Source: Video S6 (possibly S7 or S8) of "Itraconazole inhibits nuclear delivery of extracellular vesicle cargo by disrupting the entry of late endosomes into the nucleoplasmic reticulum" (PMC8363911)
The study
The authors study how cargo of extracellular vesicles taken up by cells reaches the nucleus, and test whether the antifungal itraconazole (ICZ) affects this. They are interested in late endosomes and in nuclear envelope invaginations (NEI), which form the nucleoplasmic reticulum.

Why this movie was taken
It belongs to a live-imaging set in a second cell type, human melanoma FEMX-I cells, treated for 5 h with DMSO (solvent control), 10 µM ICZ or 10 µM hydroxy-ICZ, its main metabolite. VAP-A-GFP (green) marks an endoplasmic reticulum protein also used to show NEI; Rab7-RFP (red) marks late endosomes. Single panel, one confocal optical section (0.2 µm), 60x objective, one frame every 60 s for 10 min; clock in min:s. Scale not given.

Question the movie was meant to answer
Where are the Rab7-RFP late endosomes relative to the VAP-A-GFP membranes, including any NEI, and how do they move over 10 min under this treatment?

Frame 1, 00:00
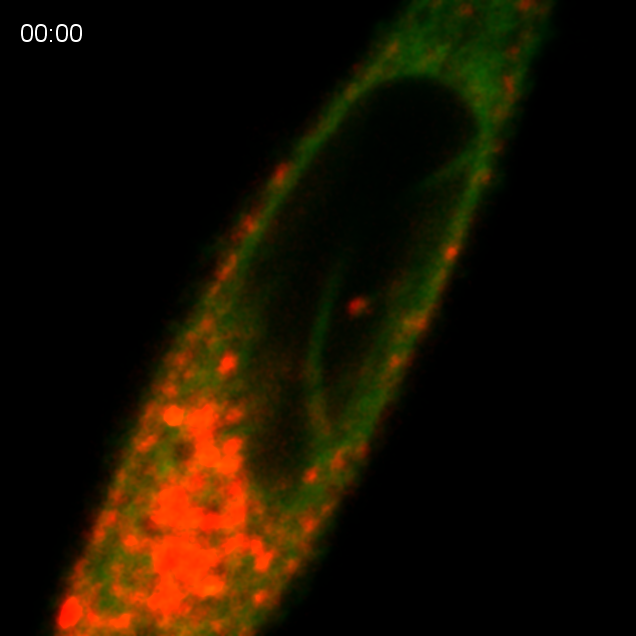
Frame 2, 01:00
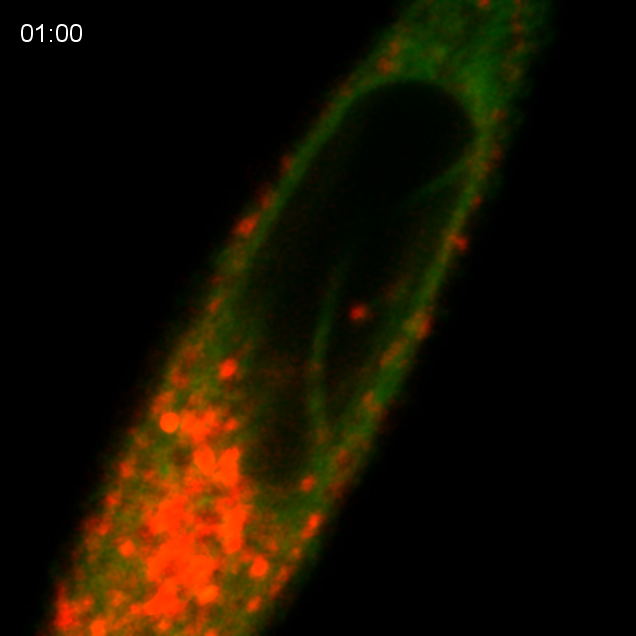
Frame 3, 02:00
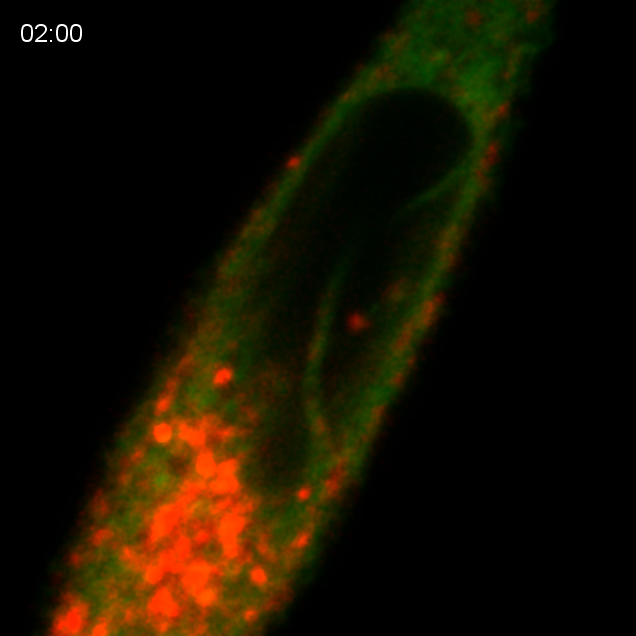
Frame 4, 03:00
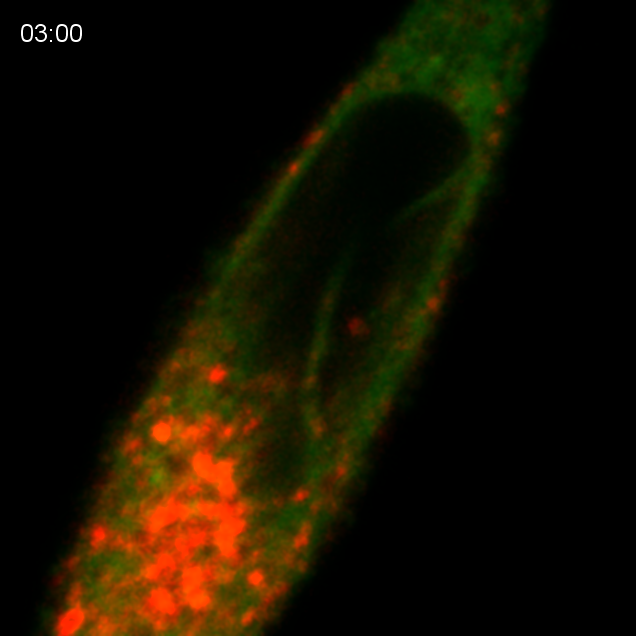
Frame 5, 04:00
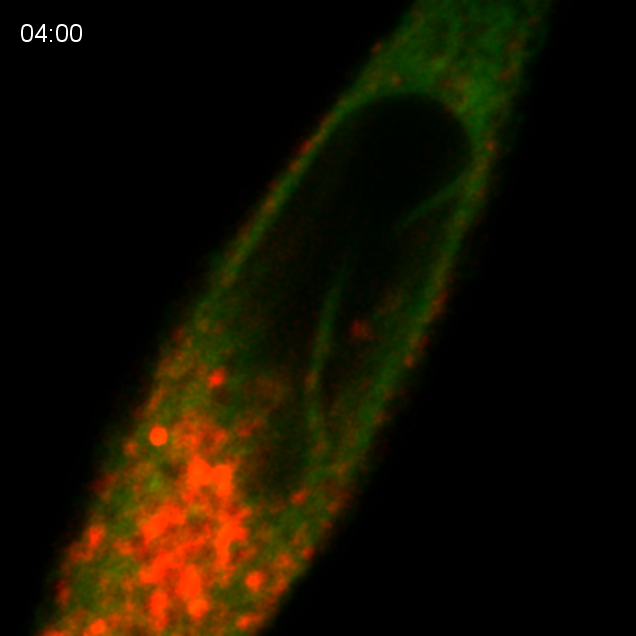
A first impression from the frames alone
A Rab7 endosome off the main invagination keeps its station in the nucleus and follows the nucleus, not the cytoplasmic cluster. Frames: a compact Rab7 spot lies beside the long VAP-A strand, at the inner end of a short VAP-A streak in frames 1-4. It advances with the nucleus toward the cluster. After frame 6 the round endosome in the cluster stops along the cell axis, while the nucleus and this spot continue a little further. The spot dims unevenly, with a partial recovery in frame 8, and is barely detectable in frames 10-11. Inference: its motion ties it to nuclear structure, such as the tip of a side fold, rather than to cytoplasm above or below the nucleus. VAP-A around it is lost from the section before the Rab7 signal is. This may mean a narrow fold tilting out of focus or, less likely, an endosome no longer surrounded by ER membrane. One section cannot exclude an endosome above or below a thin nucleus that is carried with it.

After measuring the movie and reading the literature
Late endosome rides along with the nucleus
In one melanoma cell, one late endosome seen inside the nuclear outline moves with the nucleus while the main endosome cluster lags behind, perhaps because it is docked on the nuclear envelope, which a single optical section cannot prove.

Whether this endosome is inside a fold or above the nucleus cannot be tested here: there is one optical section and no lamin marker, and cytoplasm directly over the spot cannot be tracked. What follows concerns one spot in one cell.

The nucleus slides toward a dense cluster of Rab7 late endosomes, and an isolated Rab7 spot lies inside the nuclear outline beside the long VAP-A strand. The spot is real, strong in frames 1-9 and faint in 10-11. Along the cell axis spot and nucleus both advance about 40 px in 10 min; the cluster advances about 20 and stops after frame 6, as its round endosome does near 27. The spot's axis misfit is about 4 px for strand or nuclear tip, 8.4 for cytoplasm ahead of the nucleus and 9.2 for the cluster. So the spot does not follow the cluster.

Other measurements weaken the step from there to nuclear attachment. Front cytoplasm ends almost as far on, and its step correlation with the spot (0.76) is close to that of the strand (0.82). The spot slips 4-8 px against the strand and up to 10 px sideways against a nuclear model. Dragged perinuclear cytoplasm therefore remains possible, at about 30%.

Earlier loss of VAP-A is not established. Net green falls in proportion to red until frame 10. A separate green peak is indeed found only in frames 1-5, but rising flank haze would hide it. The spot dims by 87%, more than the general fall of red, and rebounds locally in frame 8; bleaching plus a change of depth is the simple inference.

The movie is Video S8, the H-ICZ cell, by match with Figure S5d, where the spot is visible but unmarked. In the DMSO row the authors mark a 'stationary' late endosome; it travels 82 px with its nucleus, but neighbouring cytoplasm does too, so it is no independent proof. The single ICZ nucleus shows 0 foci in 11 of 11 frames, which fits the paper's own result but is one cell.

My best reading, at about 65%, is an endosome docked on the nuclear envelope, at a side fold or on a nuclear face. Static, docked envelope-associated endosomes were reported in 2015 (PMC4579783) and Rab7 endosomes in invaginations in 2017 (PMC5362417). What is left is one more example, seen while the nucleus moves. A fast z-stack with a lamin marker would decide.

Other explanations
1. Undocked endosome in cytoplasm above or below the nucleus, dragged with it: about 30%. For: front cytoplasm ends almost as far on and steps similarly (0.76), slip is present, flank haze rises near the spot. Against: front cytoplasm lags in mid-movie (18-19 versus 29 px at frame 6), and flank VAP-A and cluster fit worse. Cytoplasm directly over the spot could not be tracked, so the decisive comparison is missing.
2. Endosome free in nucleoplasm or stripped of ER membrane: about 3%. The separate VAP-A peak does vanish after frame 5, but haze hides it and net green stays proportional to red until frame 10.
3. Noise or splice: about 2%; smooth track over nine strong frames. Red-to-green bleed-through may supply the weak green AT the spot: other red spots have a scattered ratio, median 0.11-0.18.

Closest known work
Nearest: PMC4579783 (passages opened). Nuclear envelope-associated endosomes are largely static, at least threefold slower than cytoplasmic ones, and read as docked; Rab7 co-labelling shown. Differs: toxin cargo, MG63 cells, no translating nucleus in passages read. Left as new: only one example beside, not on, the main invagination while the nucleus translates.
PMC8363911 (source, opened): stationary Rab7 endosome at an NEI in DMSO FEMX-I; endosomes along the strand in this cell.
PMC5362417 (passages opened): Rab7 late endosomes in envelope invaginations, z-stacks and live; no nuclear-frame motion in passages read.
PMC10415338 (passages opened): VOR complex and NEI in HIV infection; no such tracking in passages read.
PMC7563309, PMC12224920, PMC6721735: search abstracts only, not opened.

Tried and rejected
Flank endosomes as a mobile control: tracking erratic (correlation 0.71-0.89), unusable, so no claim rests on it. Whole-nucleus affine model: fits along the axis but 8.2 px rms overall from sideways drift. Step correlation as a discriminator: does not discriminate well. Gaussian integral as a focus measure: too noisy. First automatic focus counts in DMSO and ICZ: mask leaked, replaced by ellipses; the DMSO ellipse still includes NEI and haze. VAP-A lost first: not established. Authors' arrowheads marking this spot: rejected on zooming.

